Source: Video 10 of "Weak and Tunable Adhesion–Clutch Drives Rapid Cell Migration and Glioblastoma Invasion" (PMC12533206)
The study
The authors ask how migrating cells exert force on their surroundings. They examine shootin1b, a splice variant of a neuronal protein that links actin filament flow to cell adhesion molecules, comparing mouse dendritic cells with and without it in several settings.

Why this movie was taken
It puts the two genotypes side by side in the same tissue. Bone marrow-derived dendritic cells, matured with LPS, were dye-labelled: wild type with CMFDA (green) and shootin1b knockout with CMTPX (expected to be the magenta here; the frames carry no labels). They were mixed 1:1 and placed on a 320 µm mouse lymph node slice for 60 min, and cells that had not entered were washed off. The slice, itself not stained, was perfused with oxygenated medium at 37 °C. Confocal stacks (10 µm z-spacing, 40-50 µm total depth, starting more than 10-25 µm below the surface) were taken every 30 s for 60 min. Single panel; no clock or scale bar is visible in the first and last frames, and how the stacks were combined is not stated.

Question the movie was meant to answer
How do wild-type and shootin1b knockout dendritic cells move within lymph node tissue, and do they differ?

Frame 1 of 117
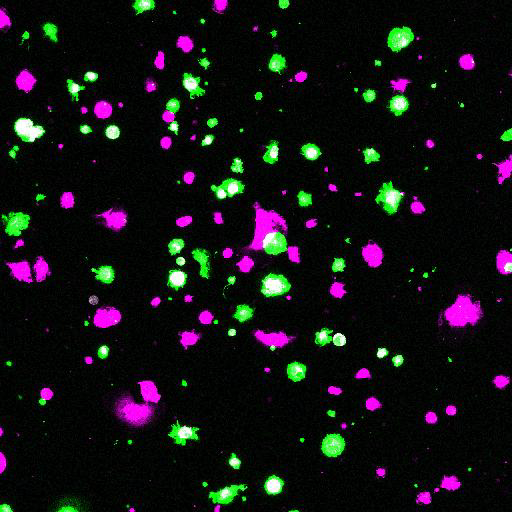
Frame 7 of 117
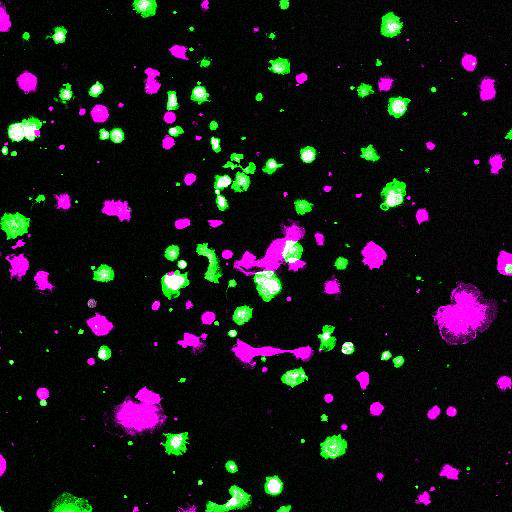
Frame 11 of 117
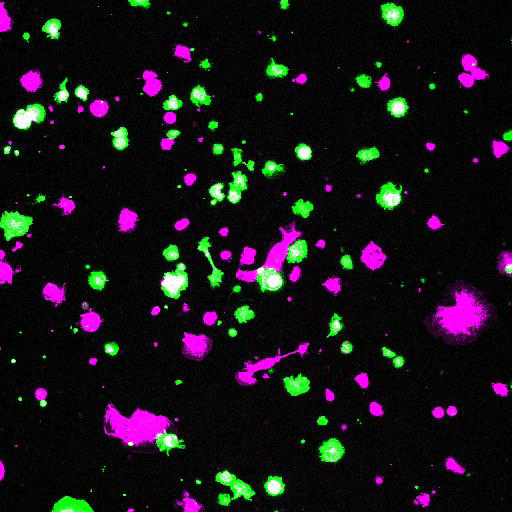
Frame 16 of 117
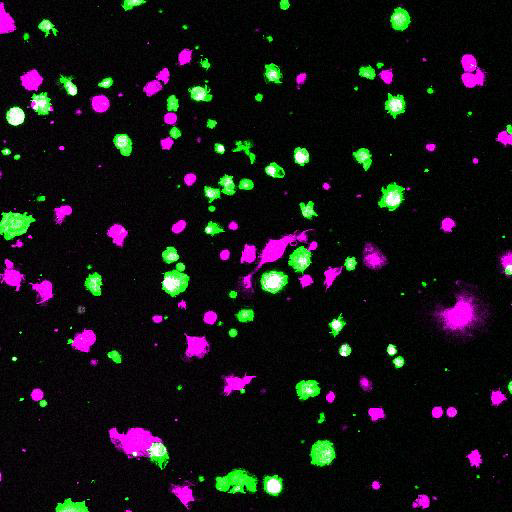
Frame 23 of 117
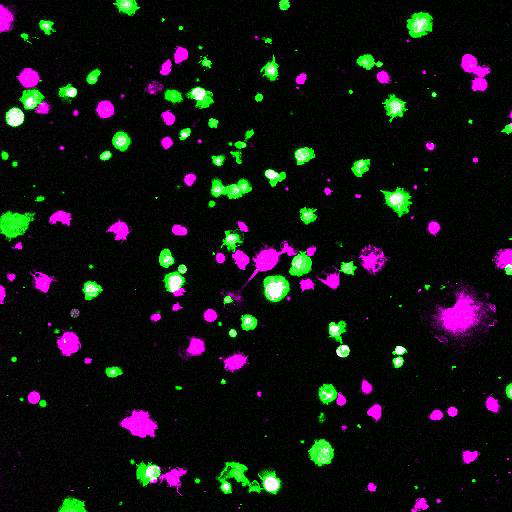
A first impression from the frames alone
The genotype difference, if real, may lie in how often cells are arrested rather than in how fast runners go. Seen: runners of both genotypes cover similar body widths (wild type around frames 32-39, knockouts at 60-67 and 86-94), while several small round knockouts, such as the group toward the lower right, hardly move for the whole movie. The earlier rough tracks gave nearly still 10-min windows in 37-45% for knockouts against 28-29% for wild type, with a small gap over 2 min. Inference: losing a clutch might lower the chance of starting or keeping a run, while a cell already in a run uses friction or other adhesions. That predicts a two-state difference that mean speed would blur. Survival or smaller knockout bodies could give the same pattern.

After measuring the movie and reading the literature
No clear arrest difference between the two genotypes
In one lymph node movie, 52 wild-type and 48 shootin1b-knockout tracks showed overlapping run speeds and similar shares of still time, so an arrest difference is not shown, although a modest one cannot be excluded.

The question was whether dendritic cells lacking shootin1b stop more often but run normally once moving. The decisive tests, namely 3D tracking, swapped dyes, a viability dye and more slices, cannot be run on this movie.

I tracked bodies of both colours through the 117 frames: 52 wild-type and 48 knockout tracks, without edge objects and the very largest bodies. One part of the observation holds. Run speeds overlap (3.11 vs 3.31 px/min, p=0.42), and some small round knockouts stay put throughout. Of two inspected at lower right, one changes shape and the other remains a disc. Mostly still tracks number 9 of 45 wild type and 10 of 44 knockout; 4 of those 9 and 7 of those 10 are round.

The arrest difference is not established. Knockouts are still in 40% of 2-min windows against 35%, and 38% of 10-min windows against 36% (p=0.46, 0.83). Starting and stopping rates are close. The gap is +22 points in the top half of the field and -11 in the bottom.

Several results lean the other way. The pooled gap is positive at all four detection thresholds, reaching 30 vs 40% over 2 min (p=0.15). Matching size widens it to 28 vs 39% (p=0.17). Leaving out round bodies removes the pooled gap, but roundness may follow from arrest or dye. Power is poor: freezing 20% of tracks would be detected a third of the time, and a 20% speed loss under half the time. So the data argue against an effect near 40 points, not a modest one. For the same reason I neither see nor contradict the lower mean speed the authors report from 56 and 55 cells; their Figure S8 could not be opened.

The gel data are mixed. By eye, Figures 4D and 5E show plain knockouts slower within the moving range, with near-zero groups of similar size, which is against a pure arrest effect. Yet knockouts given the AA mutant in Figure 4D have a large near-zero group and keep fast runners, as the arrest idea predicts. In Video 5, one knockout is both stiller and slower than one wild type.

Mode switching is known in dendritic cells (PMC10110959, PMC4491822), and CLEC-2 was studied in a similar slice assay (PMC3556784). A role for shootin1b in arrest remains an untested idea; this movie does not show it.

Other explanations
The rivals overlap, so probabilities need not sum to one.
1. Genotype raises arrest, run speed intact (first reader): about 12%. For: +4 to +10 points pooled, +11 size-matched, none significant; in Figure 4D the KO + AA-mutant column has a large near-zero group with a fast tail kept to about 8 um/min, the pattern this idea predicts (by eye). Against: regional reversal, near-equal switching; in the top half, where KO are stiller, their 10-min run distance is also lower (17.9 vs 13.9 px, p=0.053). In gels, plain KO fill the WT gap at about 0.8-2.7 um/min and have a lower upper tail, with near-zero groups of roughly similar size (by eye).
2. Viability or shape: about 35% for part of the pooled gap. Round tracks: 14 of 52 WT, 18 of 48 KO; still in 44 and 46% of 10-min windows. Non-round: 2-min 29.6 vs 27.4%, 10-min pooled 32.1 vs 30.0%, but per-track average 25 vs 28%. Roundness may be a result of arrest or of dye, so removing round cells is a biased control. Small size alone does not explain it: the gap widened when size was matched.
3. Dye or display: about 30% for part of it. Still KO centroids jitter less (0.20 vs 0.36 px), confounded with their size and shape. In the opposite direction, magenta pixels under green were masked out, which can add false KO motion.
4. The paper's mean-speed drop, missed here: possible. A 20% fall would be missed more often than seen.

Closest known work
PMC12533206 (source, passages and Figures 1, 4, 5 opened): nearest; same movie and cells, mean speed only, no arrest/run split seen.
PMC3556784 (opened in passages): nearest in assay; WT and CLEC-2-deficient DCs in lymph node slices, displacement and velocity; different gene, no arrest split in passages read.
PMC10110959 (opened in passages): DCs switch among slow-diffusive, slow-persistent and fast-persistent modes; no shootin1b, 2D.
PMC4491822 (opened in passages): Ii and myosin II set slow phases of immature DCs; different gene, cell state and setting.
Left as new: only the untested idea that shootin1b acts on arrest; no finding. Searches gave no match.

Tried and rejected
Thirteen track sets with five measures each (four thresholds, three subsets by size or shape, two time halves, four field halves), uncorrected. Only the top half passed 0.05: more still KO (p=0.03) and lower mean speed (2.37 vs 1.56, p=0.042). The bottom leaned the other way (1.90 vs 2.66, p=0.057). Other still cut-offs in a check gave gaps of -2 to +8 points, all intervals spanning zero. Regression with log area: genotype coefficient 0.00 (-0.15 to +0.15) for still fraction. Power was simulated by resampling WT tracks, not by altering images. The slice tracker was plotted on frames but not checked against hand tracks, and is unreliable in dense clusters. In Video 5 a separate simple tracker matched the authors' traces; its first script failed.

